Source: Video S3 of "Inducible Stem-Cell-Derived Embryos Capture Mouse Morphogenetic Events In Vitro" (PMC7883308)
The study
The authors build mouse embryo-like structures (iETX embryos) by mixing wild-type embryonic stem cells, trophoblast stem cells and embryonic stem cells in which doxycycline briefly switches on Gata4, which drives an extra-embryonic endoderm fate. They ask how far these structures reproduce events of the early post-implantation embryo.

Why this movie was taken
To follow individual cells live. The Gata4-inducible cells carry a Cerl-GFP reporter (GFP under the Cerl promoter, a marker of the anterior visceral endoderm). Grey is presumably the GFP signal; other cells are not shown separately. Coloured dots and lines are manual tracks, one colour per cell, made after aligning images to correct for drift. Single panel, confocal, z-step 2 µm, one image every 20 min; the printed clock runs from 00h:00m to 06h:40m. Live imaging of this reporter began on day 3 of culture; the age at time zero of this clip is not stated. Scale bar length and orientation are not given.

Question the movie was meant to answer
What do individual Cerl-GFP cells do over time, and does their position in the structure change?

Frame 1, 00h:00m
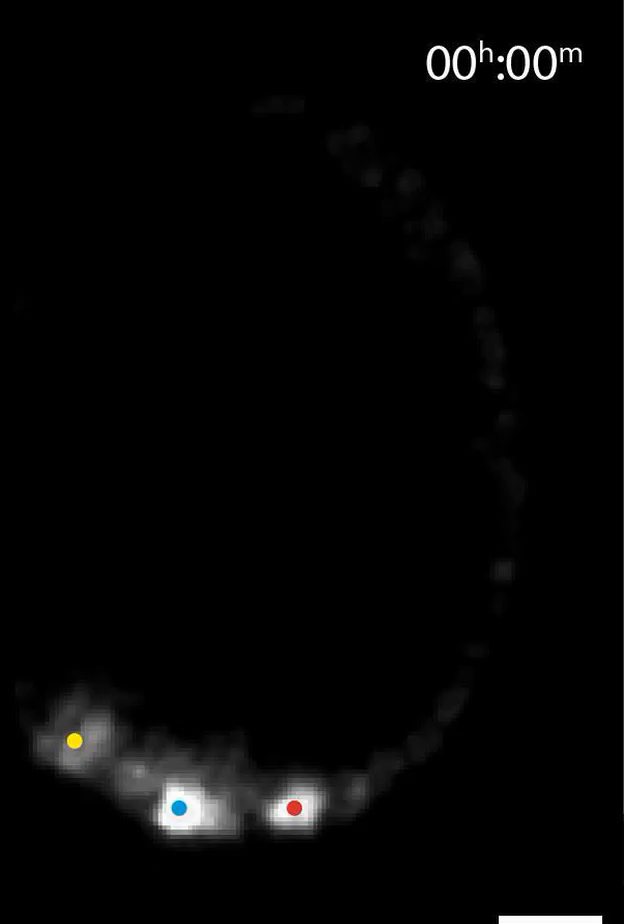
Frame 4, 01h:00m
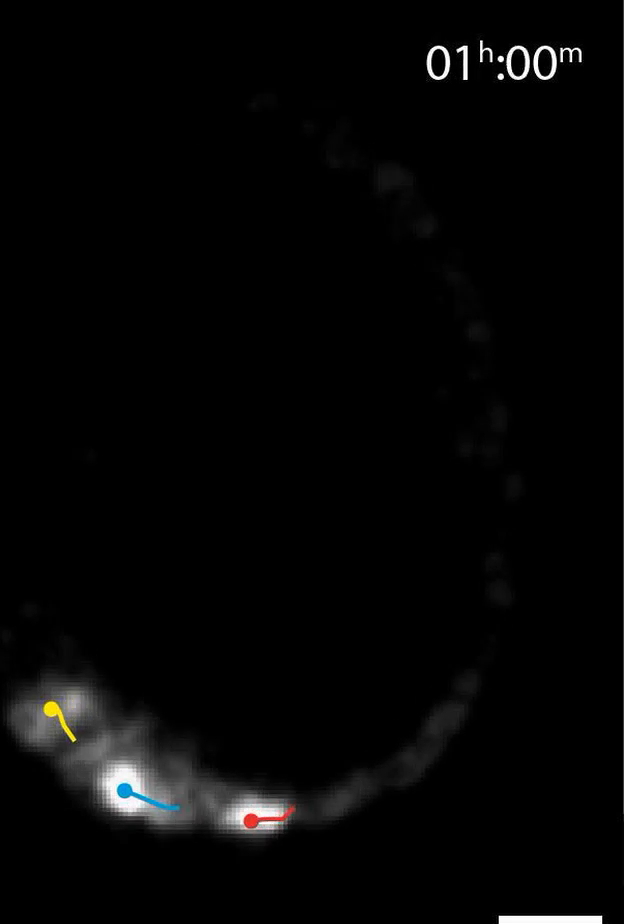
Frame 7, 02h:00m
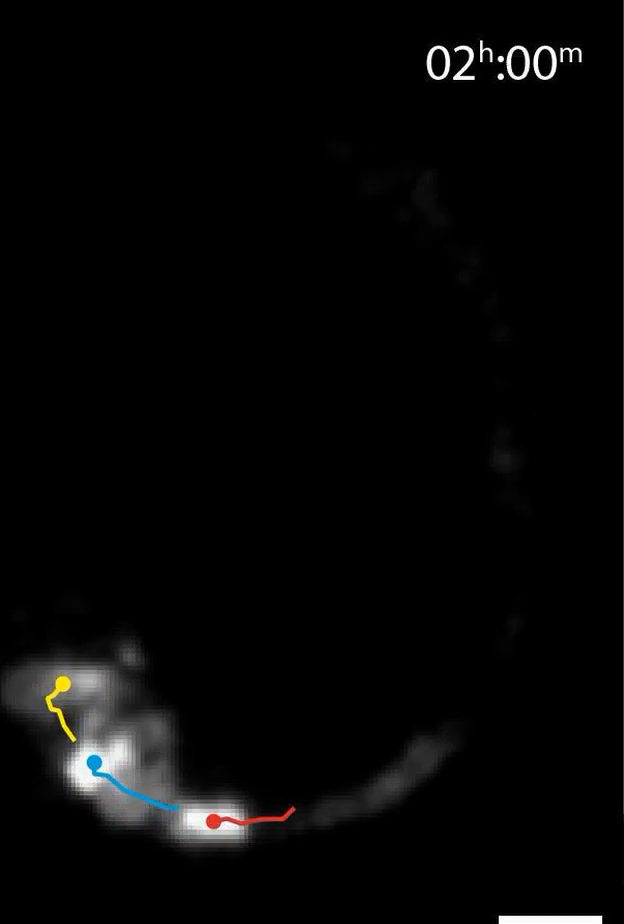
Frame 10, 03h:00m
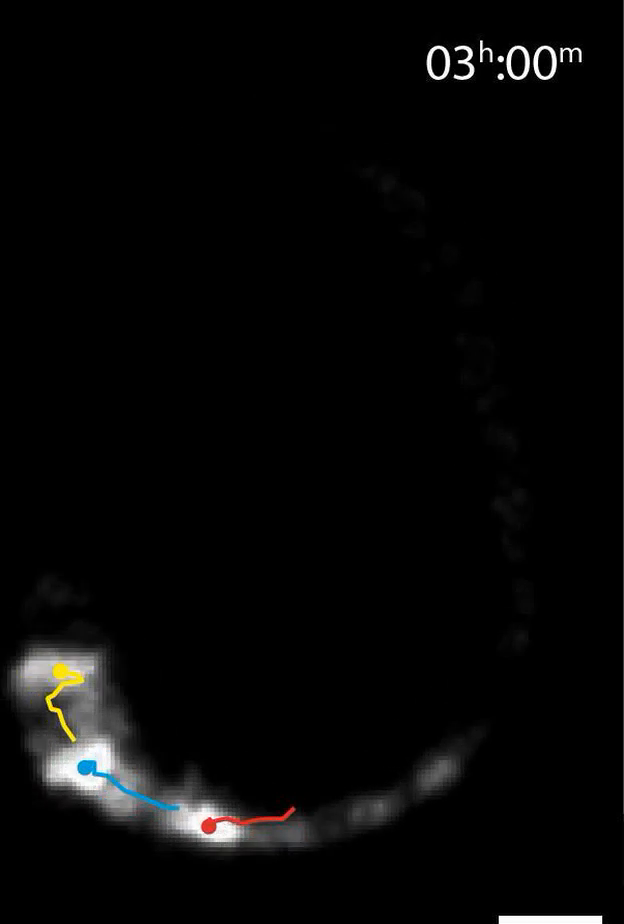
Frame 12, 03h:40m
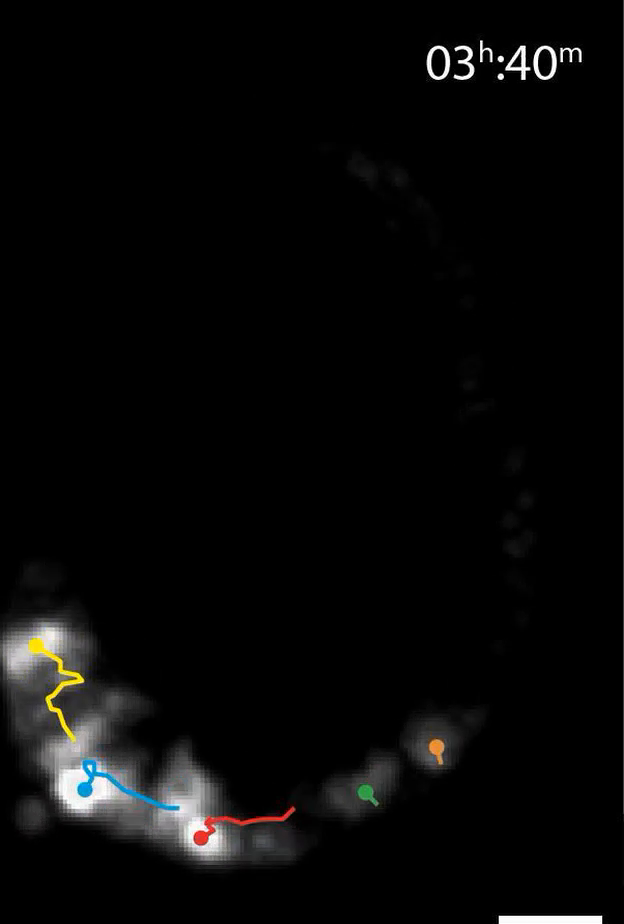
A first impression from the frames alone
The front moves in an inchworm-like cycle: followers close up, then the leader extends. By eye, the leader-to-middle distance goes through nearly two cycles: about 1.2 scale-bar lengths at 00h00, 0.8 at 02h20, 1.5 at 03h40, 1.1 at 05h20 and 1.5 at 06h40. Each extension follows a close approach. During the first extension the middle cell slips back toward the tip, as if recoiling. The middle-to-trailing distance stays nearly flat after 02h00, so the oscillation belongs to the front pair. The notes describe single episodes but not a repeating cycle. Inference: crowding or contact from behind may trigger the leader's advance, or contraction and relaxation may alternate at the front. Steady crawling or passive flow of the layer would not predict this. Two cycles in one structure could still be chance.

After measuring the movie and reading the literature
Uneven front spacing, but no proven inchworm cycle
In one embryo-like structure the gap between the first two tracked cells closes, opens, and partly repeats, but fewer than two cycles were seen, the first opening coincides with a change in the optical view, and the proposed push from behind is not supported.

Cells of the anterior visceral endoderm leave the tip of these embryo-like structures and move up one side. The reader proposed that the front does so like an inchworm: followers close up, then the leader extends.

The tests that would establish this are missing or negative. Depth cannot be recovered from the movie. A crowding trigger predicts that a small gap precedes a large leader step; across 20 steps the correlation has the wrong sign (+0.31, p 0.18).

The distances are right. The gap runs 36, 24, 45, 34 and 46 um, while spacing behind the middle cell stays nearly flat. An unseeded GFP measure in mmc2, which contains the same frames, follows the tracks (rho 0.92) and shows the first swing clearly and a smaller second one, ending at 38 um rather than 46. That is one full swing and one weaker one, in one pair of one structure. Null series match the reversals in 3-61% of runs depending on threshold; an autocorrelation chosen after the fact gives about 0.01. In 8 measurable frames before the clip the gap stays at 34-45 um. The leading pair in mmc5 opens, dips once and reopens.

The view also changes. Most of the first opening and the middle cell's backward slip fall on two of the three poorest brightfield matches, as debris goes out of focus, and the leader blob changes shape. But several measurements speak against a purely optical cause. The poorest match has little spacing change; 4 of the 6 largest spacing steps lie elsewhere; step size and mismatch correlate only weakly (rho 0.40, p 0.08; 0.29 without the three worst); projected outline length does not jump. I therefore hold artefact at 40% and not as the verdict.

What is seen is that leader and followers do not advance evenly: the first closing occurs under good imaging, and middle and trailing cells stall together while the front moves. The cause is untested. This resembles mouse embryos, where leading cells extend and partly retract projections over 1-2.5 h and their bodies pulse in place before moving fast (PMC2914637). The source prints the tracks in Figure S3F and reports direction and mean speed, not spacing.

Verdict: spacing change confirmed in one pair; repeating cycle and trigger not supported; what remains is an unsurprising case of uneven migration, partly confounded by imaging.

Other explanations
1. The first opening is mainly an optical or tilt artefact: about 40%. For: 2 of the 6 largest spacing steps, including the two largest, fall among the 3 worst brightfield matches (3/190 = 0.016, post hoc); debris defocuses; the leader blob brightens and changes shape. Against: the worst-matched step of all (9-10) has only +1.8 um; 4 of the 6 largest steps are not among the 3 worst matches; overall correlation of step size with mismatch is rho 0.40, p 0.08, inner texture 0.28, p 0.24 (signed step 0.52, p 0.02), falling to 0.29, p 0.26 without the three worst steps; the poor match just before the clip (mmc2 9-10, 0.858) has about 1 um of spacing change; the projected outline length changes only 206 to 221 px over frames 9-12, within a steady lengthening; other cell spacings hardly change. A whole-body tilt alone is therefore not shown.
2. True repeating inchworm cycle with contact trigger: about 5%. For: two minima and an autocorrelation peak near 200 min. Against: fewer than two cycles, wrong-sign trigger test, no closing before the clip, no repeating cycle in mmc5.
3. The dot moves between cells as the main cause: about 5%. For: unresolved blob and a last frame where dot and blob differ by 8 um. Against: unseeded GFP shows the first swing.
Translation and in-plane rotation cannot change distance.

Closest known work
Nearest, opened: PMC2914637. Leading AVE cells in mouse embryos extend projections lasting 1-2.5 h that partly retract and extend again; cell bodies pulse with little net movement, then move rapidly. Same: stop-and-go of leading AVE on a similar time scale. Differs: single-cell bodies and protrusions in embryos. Left as new: only a varying leader-middle gap in one iETX structure.
PMC6553843 (opened): AVE speed rises after a wave of division; no cell-to-cell spacing in the passages read.
PMC11511681 (opened): basal projections emerge and retract; no spacing cycle in the passages read.
PMC4216468 (review, opened): basal projections and intercalation; no spacing cycle in the passages read.
PMC3274502, PMC12548847: search results only. Omelchenko 2014, cited by the source, was not found by search and was not read.

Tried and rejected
My first reading, mainly artefact at 60%, was lowered after checking: outline length shows no jump, most large steps are not at poor matches, and the step-size correlation is not significant. Drift and in-plane rotation: rejected. Pure dot error: rejected for the first swing. Pure random walk: weakly disfavoured by two post-hoc tests, not by the 0.2- or 0.35-bar thresholds. Outline segmentation failed in some mmc2 frames (1-5, 12, 13, merged with a neighbour) and was used only for frames 14-30. Alignment of mmc5 with mmc3 to test focus there did not give a consistent offset. Front height at higher thresholds was unstable.

